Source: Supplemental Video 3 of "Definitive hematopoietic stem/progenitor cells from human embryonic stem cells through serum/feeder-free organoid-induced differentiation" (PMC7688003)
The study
The authors grow human embryonic stem cells (H1 line) into embryoid bodies for 7 days, then let these attach and spread as organoid-like structures in medium with VEGF, without serum or feeder cells, to study differentiation towards blood stem/progenitor cells.

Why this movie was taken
It is part of following cell dynamics inside living organoids. Stem cells were labelled separately, by inserting a fluorescent protein gene at the AAVS1 safe harbour site, and mixed when the embryoid bodies were formed. Cyan is Cerulean, green is EGFP, red is tdTomato. Colour tells which starting population a cell descends from, not its cell type. Single-panel confocal time-lapse (20x objective, 25 µm z-stacks, spectrally unmixed) from day 12 to day 15 of differentiation, one frame every 30 min; the printed clock runs from 0 to about 71.5 h. Scale bar 100 µm. The paper gives a second movie (Video 2) the same caption; the exact region filmed is not stated.

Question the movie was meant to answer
How do cells of each colour behave over these three days, in shape, movement, number and position relative to one another?

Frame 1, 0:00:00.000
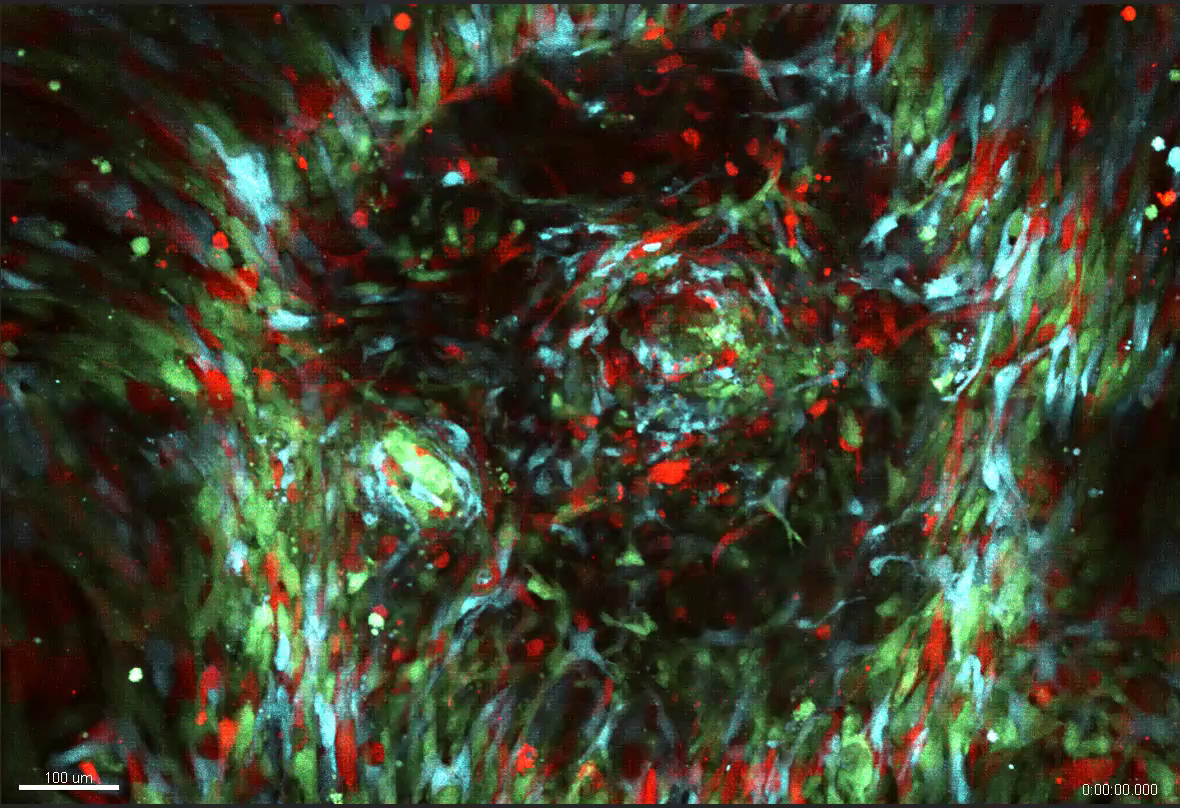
The organoid is a self-organising tissue grown from H1 embryonic stem cells, twelve days into differentiation and several days after its embryoid body attached and spread under VEGF. In related cultures, such tissue contains mesoderm-derived stromal, endothelial and early blood cells. The Cerulean, EGFP and tdTomato genes at AAVS1 are inherited by all progeny, so each label reports which starting population a cell came from and not what it has become. The movie can therefore ask whether descendants of separate founders stay together as patches, intermix or move apart.

At the start, the three populations are already finely mixed, so growth and migration since aggregation have not left large single-label territories. Spindle-shaped cells of all three labels form one dense belt around a sparser central region: along its sides they run parallel to the edge, while at its ends they point outward. Such alignment is typical of contractile stromal sheets, though identity is unproven. I call the sparse region a cavity, but tissue lying outside the imaged depth would also look empty. Within it, elongated cells wrap concentrically around a rounded core, and a smaller compact nest, rich in EGFP cells and rimmed by Cerulean cells, sits beside one side of the belt. Branched, isolated cells span the sparse zones, probably migrating or anchoring to matrix. Scattered small round bodies could be blood-like, dividing or dying cells; a single frame cannot distinguish these.

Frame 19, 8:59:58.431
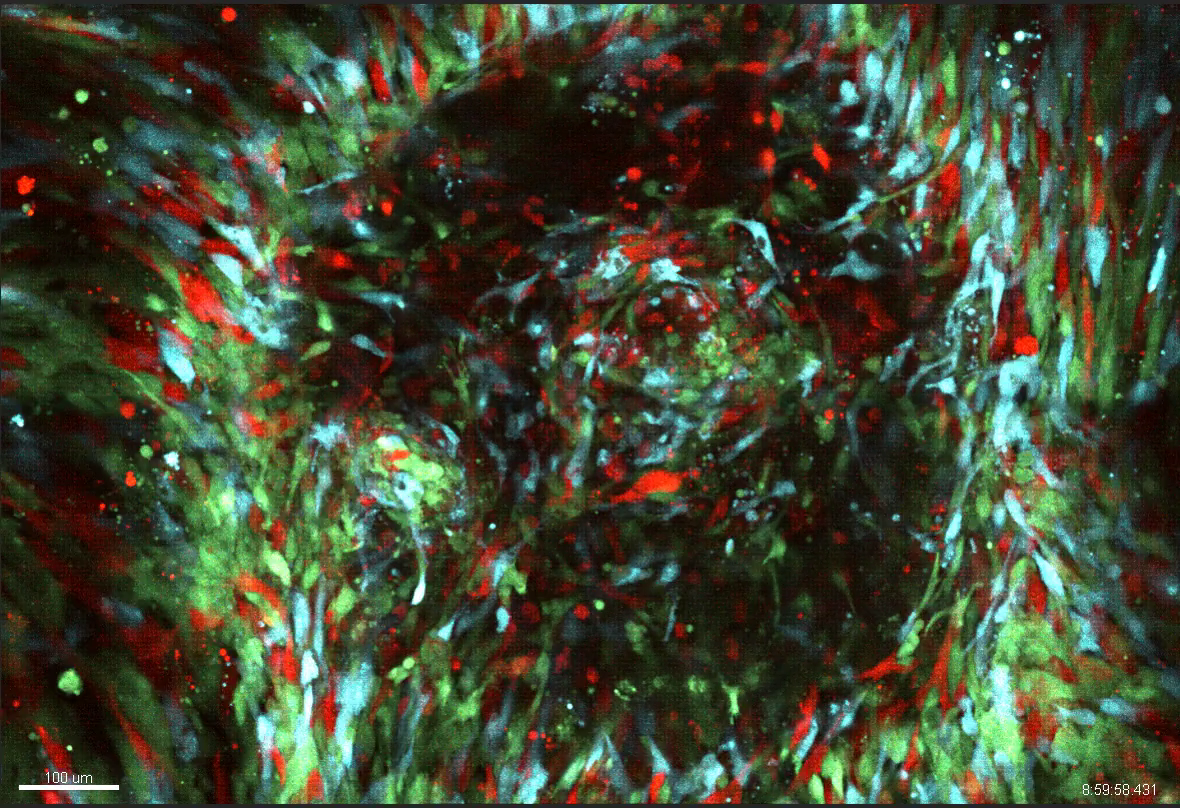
The organoid keeps its architecture while individual cells move through it, so the streams and central whorl are maintained by continual rearrangement, probably through crawling and contact-guided alignment. In the stream on the side away from the EGFP-rich nest, neighbours change from one time point to the next. By nine hours its lower part has fanned outward into formerly dim tissue, with cells of all three labels taking part, so this behaviour is not tied to one founder population. Along the inner edge, EGFP and tdTomato cells stretch into long processes that follow the cavity's curve, as expected if tension or matrix guides them.

The nest loosens: its Cerulean rim breaks up, and a thin Cerulean process grows from its lower margin from about 7 h, reaching some 85 µm with a swollen tip by 9 h. That growth suggests a rim cell is reaching out of the nest, though it may still be attached. A large tdTomato cell beneath the whorl holds its place but elongates, suggesting anchorage. Many bright round bodies around the streams keep changing position, favouring loosely attached cells, while clustered small Cerulean particles look more like fragments of dying cells.

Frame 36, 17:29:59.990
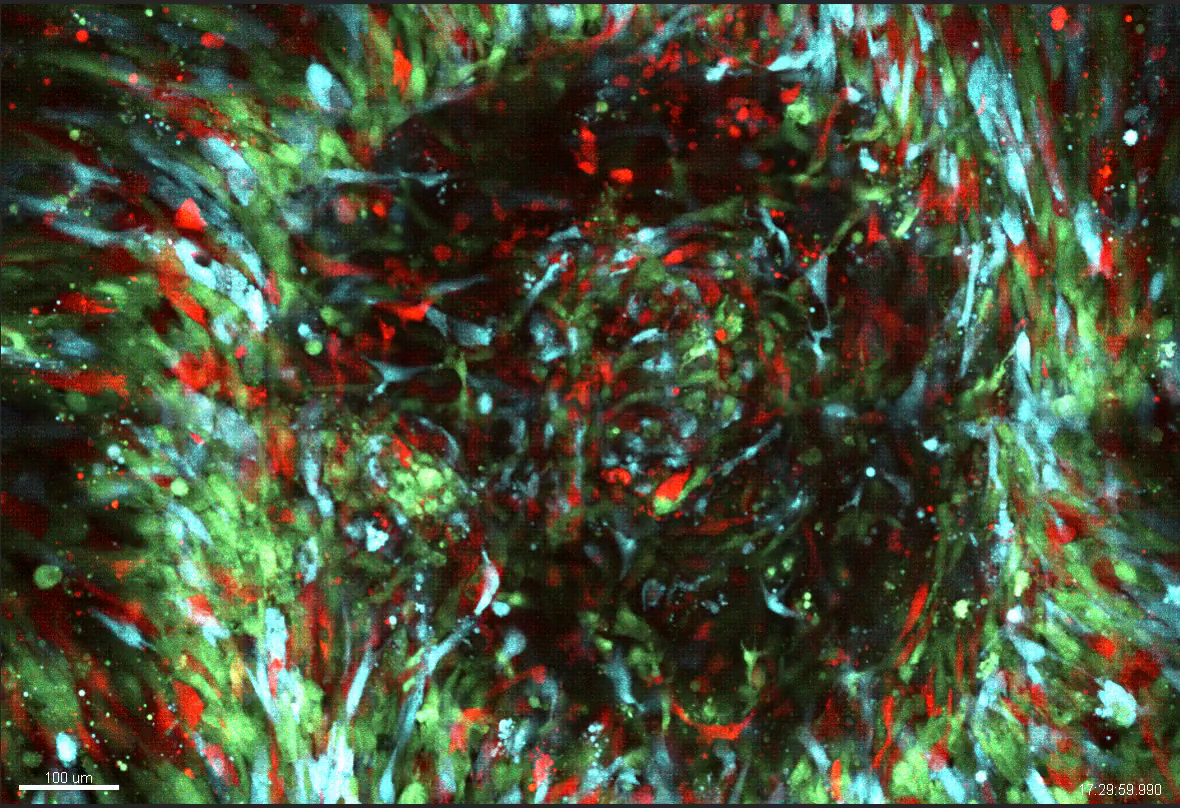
The stream beside the EGFP-rich nest now spreads away from the cavity, as the opposite stream did earlier, so outward expansion is a shared behaviour of these sheets. EGFP cells, many of them short and broad, fill the dim outer margin from about 12 h. Cerulean and tdTomato cells are interspersed among them, and by 17.5 h many lie obliquely. Crowding relieved by sliding of neighbours would explain this. Division may contribute, but I see no clear mitoses, and cells rising into the imaged depth could look similar.

The nest keeps its place and its EGFP core, so the earlier loosening was mainly rim turnover. A thin Cerulean process still runs below it at 13 h, then disappears; a curved Cerulean cell there gives way to a lumpy cluster, perhaps rounding or dying.

The whorl persists while its cells rearrange. Beneath it the tdTomato cell shortens and tilts without leaving, so its elongation was reversible. Long processes on the opposite cavity edge also largely disappear.

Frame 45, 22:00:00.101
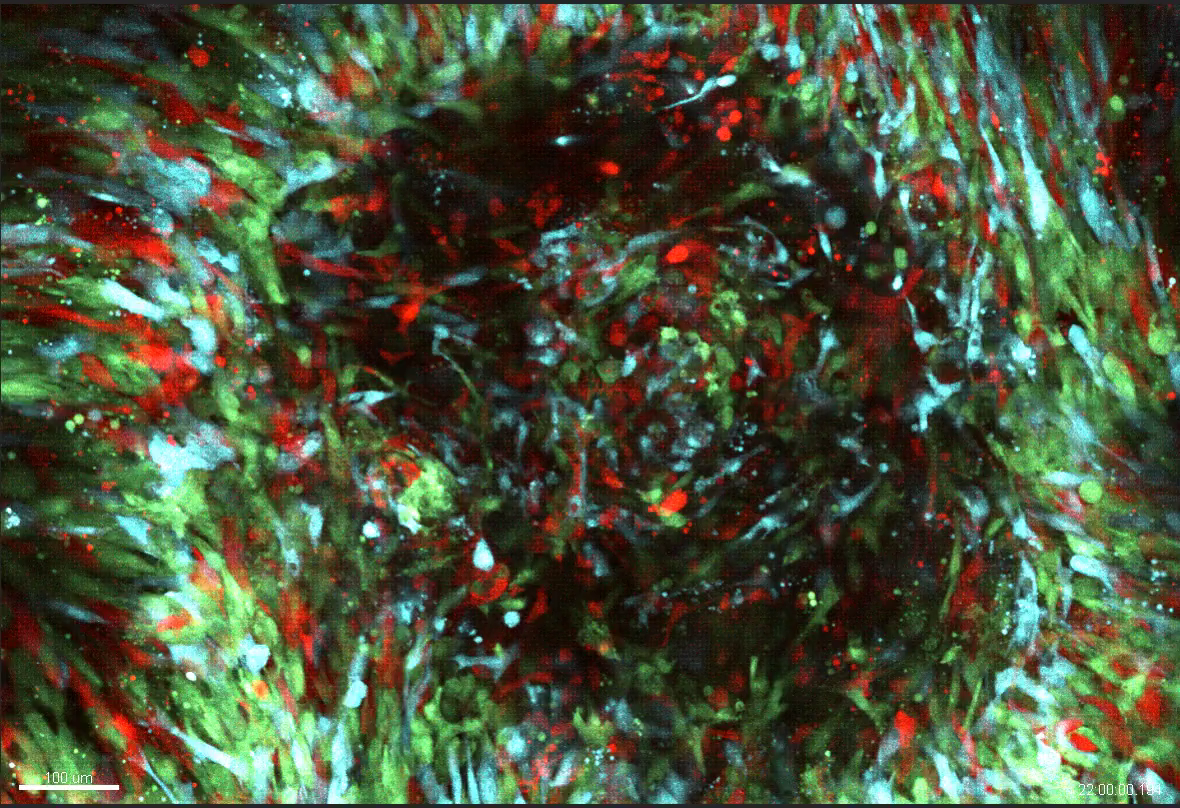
The sheet beside the EGFP-rich nest goes on spreading outward, and its cells now become more orderly. Short, broad and oblique cells give way to slender cells of all three labels pointing away from the cavity, with their tips extending into the dim margin. A patch of Cerulean cells shifts a few tens of micrometres the same way while the nest stays put, so part of the sheet probably slides as a coherent group. Crawling toward free space, with neighbours aligning one another, would explain this; proliferation remains unproven.

The nest keeps its compact EGFP core, with tdTomato cells curved along one flank. Below it, a crescent-shaped Cerulean cell gives way to a teardrop-shaped one beside a ring-like tdTomato cell, probably by retraction.

The whorl survives, but rounded EGFP cells now stand out within it. They could be loosening, dividing, dying or entering the imaged depth. The tdTomato cell beneath it still holds its place, and a branched tdTomato cell beside the whorl also stays, supporting anchorage within the cavity.

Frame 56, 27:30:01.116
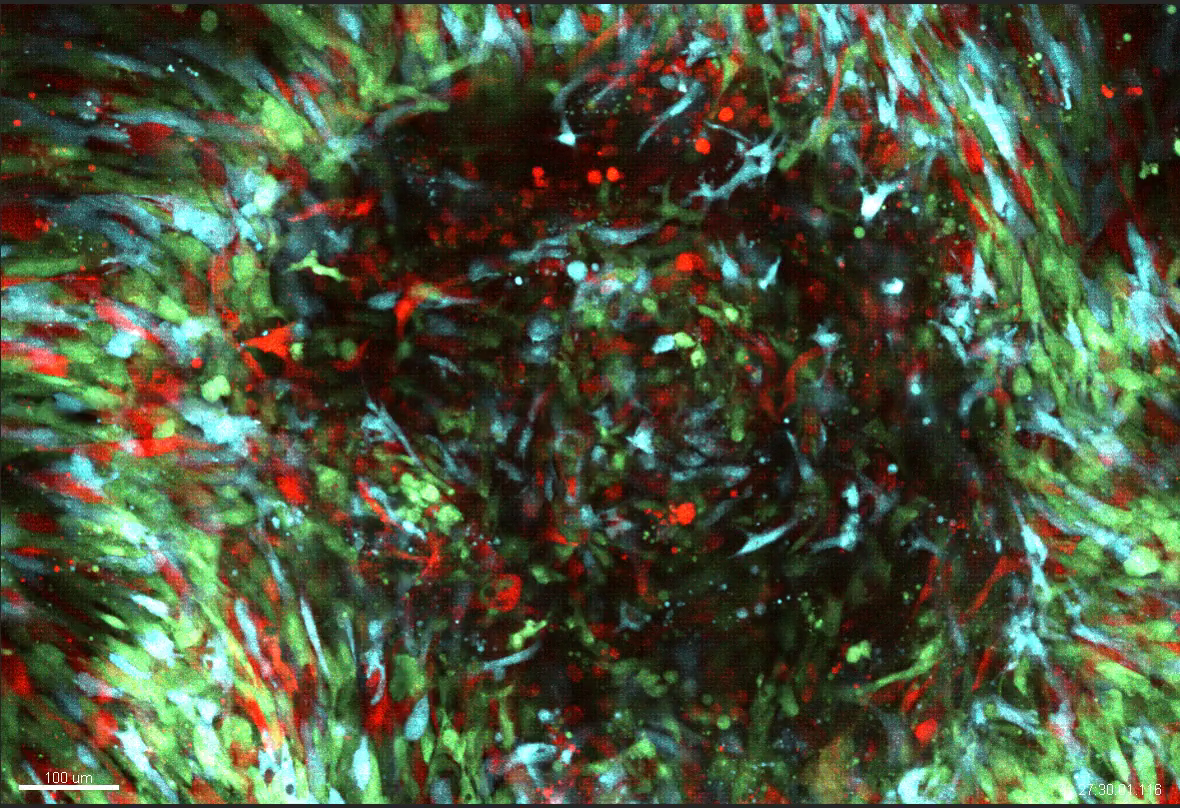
The sheet beside the EGFP-rich nest keeps reorganising from broad, overlapping cells into longer ones. Near the nest, spindle cells of all three labels now line up in a stream, while beyond them cells extend further into the once-dim margin. Sliding and mutual alignment would explain this without growth.

Between sheet and nest, two compact Cerulean cells break up in succession within about two hours, each becoming a cluster of small particles that then fades. This speed and form suggest apoptosis, with dispersal or clearance of fragments, and strengthen the earlier reading of such clusters as dying cells. The teardrop-shaped Cerulean cell beside the ring-like tdTomato cell also fades by about 25.5 h. The nest's EGFP core opens from a compact mass into separate rounded cells, so adhesion is probably weakening.

In the cavity, one lobed tdTomato body becomes a close pair of equal round bodies by 23.5 h. A third appears next to them at 25.5 h and lies about 55 µm away by the end. Division could explain the pair, although the body was already lobed at the start and may have been two touching cells; the third more likely drifted in. A branched tdTomato cell now spreads at the stream's inner edge. The whorl persists, but more loosely than before.

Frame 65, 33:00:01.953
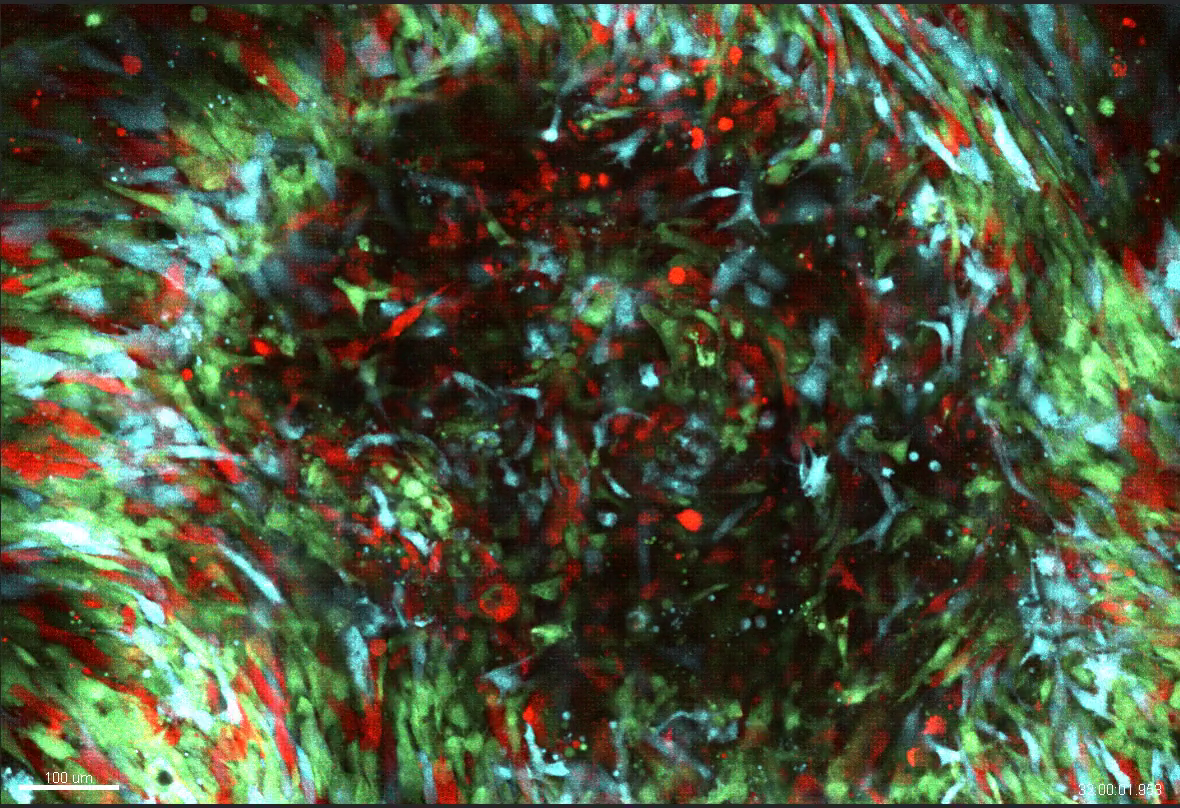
The sheet beside the EGFP-rich nest still flows away from the cavity, and its mixed cells travel largely together. One slender Cerulean cell between nest and sheet can apparently be followed: it moves about 70 µm outward in 4.5 h, roughly 16 µm/h, while turning from steep to oblique. A Cerulean patch higher in the sheet holds its place until about 30.5 h, then slides some 50 µm the same way, so advance is uneven, as if cells pull on and release their neighbours.

The nest keeps its cluster of rounded EGFP cells, with Cerulean and tdTomato cells now along its flanks; I therefore withdraw the suggestion that its adhesion is failing. The ring-like tdTomato cell persists, arguing against a rounded mitotic cell; a large vacuole or engulfed body is possible.

In the cavity, the branched tdTomato cell at the stream's edge narrows and disappears within about three hours, whereas a branched EGFP cell moves inward and resettles. The close tdTomato pair does not multiply, weakening the case for rapid division.

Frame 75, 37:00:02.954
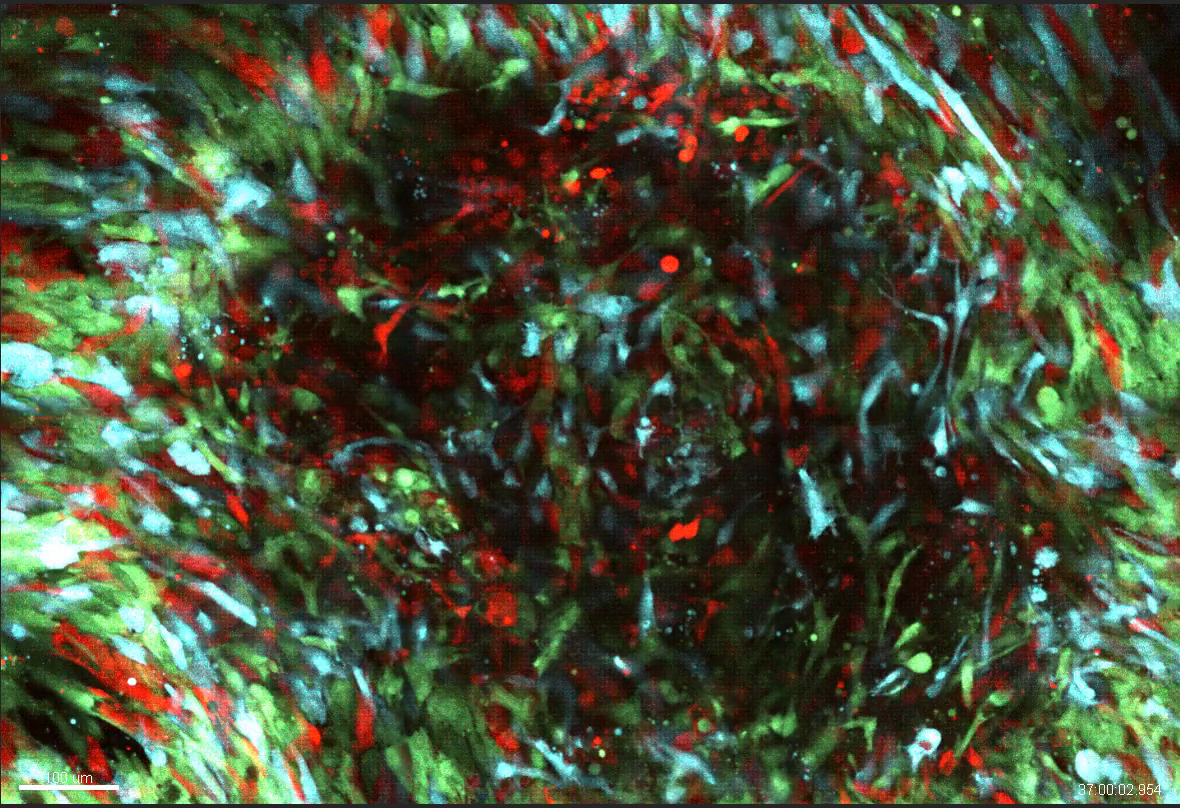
The sheet beside the EGFP-rich nest slows its outward flow and starts to slide along the cavity instead. The slender Cerulean cell covers only about 35 µm in five hours, at least half of it along the rim, after some 70 µm in the previous four and a half. EGFP cells that covered the sheet's lower corner give way between about 34.5 and 36.5 h to a dark gap, bordered by stretched tdTomato and Cerulean cells aligned along its edge. Tension could be pulling neighbours apart, although tissue leaving the imaged depth would look similar.

Near the opposite rim, a branched Cerulean cell probably engulfs a tdTomato body. It reaches among small tdTomato bodies at 33 to 34.5 h and at 35 h is round, with a tdTomato core from which Cerulean is partly excluded. The core stays inside while the cell branches and compacts again up to 37 h, which makes chance overlap unlikely. Fibroblasts, endothelial and epithelial cells can also clear dying cells [PMC5712531], so this need not be a macrophage. At the near sheet's inner edge, an elongated EGFP cell is oval at 36 h only and long again half an hour later, so it retracts briefly without dividing.

The tdTomato cell beneath the whorl stays round until 36 h, appears as two unequal bodies at 36.5 h, and is one two-lobed body at 37 h. An incomplete division or two touching cells would fit; no lasting separation follows. The ring-like tdTomato body fills in, so its hollow was not a stable compartment.

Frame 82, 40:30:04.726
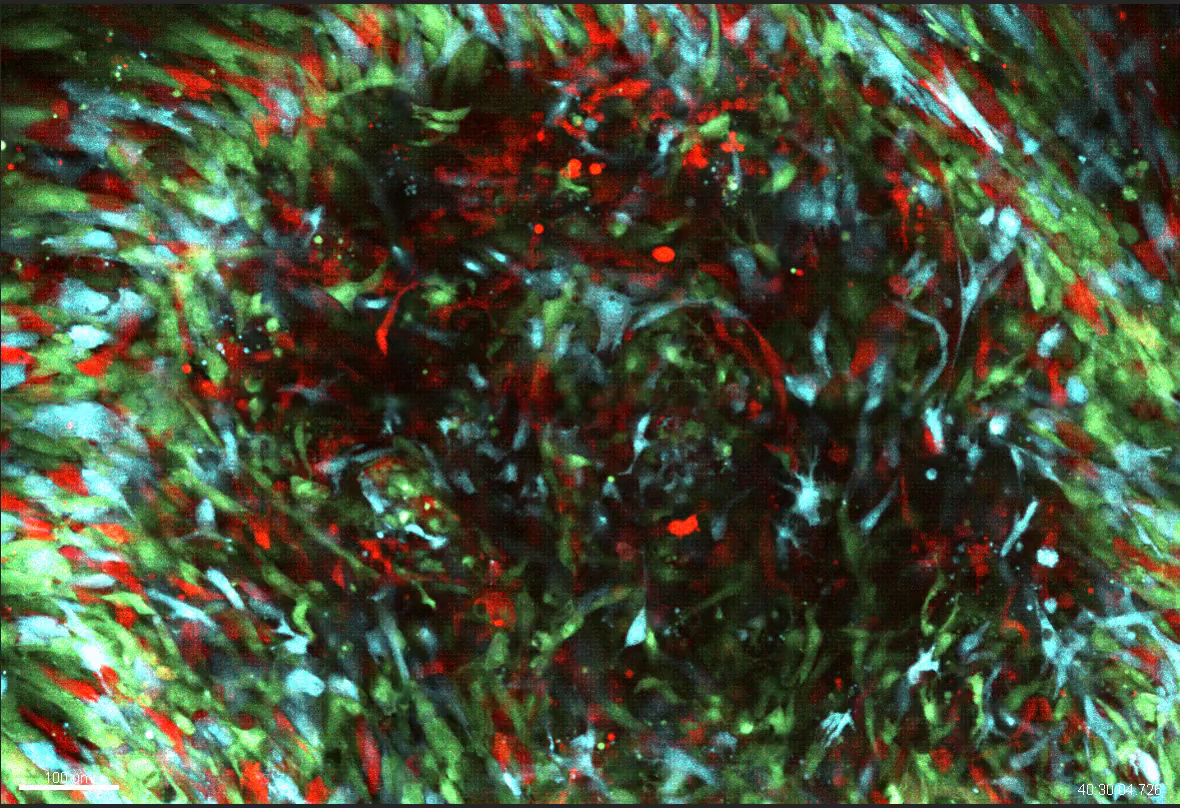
The sheet beside the EGFP-rich nest stops moving outward and slides along the cavity, away from its far end, at about 6 µm/h on average; a bright particle riding on it travels some 50 µm in three hours. Cells of all labels move together, so collective flow has changed direction, perhaps because the outer space is now occupied. The slide carries EGFP and tdTomato cells across the outer gap, which is mostly covered by about 39 h and nearly all by 40.5 h, so the opening was transient.

Within the cavity, the broad Cerulean cell beyond the whorl's lower flank stays in place but becomes star-shaped between about 38 and 39.5 h, as if replacing one main adhesion with several. Curved Cerulean and tdTomato cells line up over the whorl as an arch, a partial renewal of its wrapping. Near the opposite rim, the Cerulean cell still holds its tdTomato core at 38.5 h.

The tdTomato cell beneath the whorl is a single spindle from 37.5 h and notched again by 40 h, so division stays unproven. At the cavity rim, beyond the branched tdTomato cell from the nest, a branched EGFP cell is round at 39 and 39.5 h and then spreads as two slender, parallel profiles by 40.5 h. That fits mitotic rounding, but it already had two parallel arms at 38.5 h. Another EGFP cell near the opposite rim is round from 37 to 38 h and re-extends as one cell, so rounding alone does not show division.

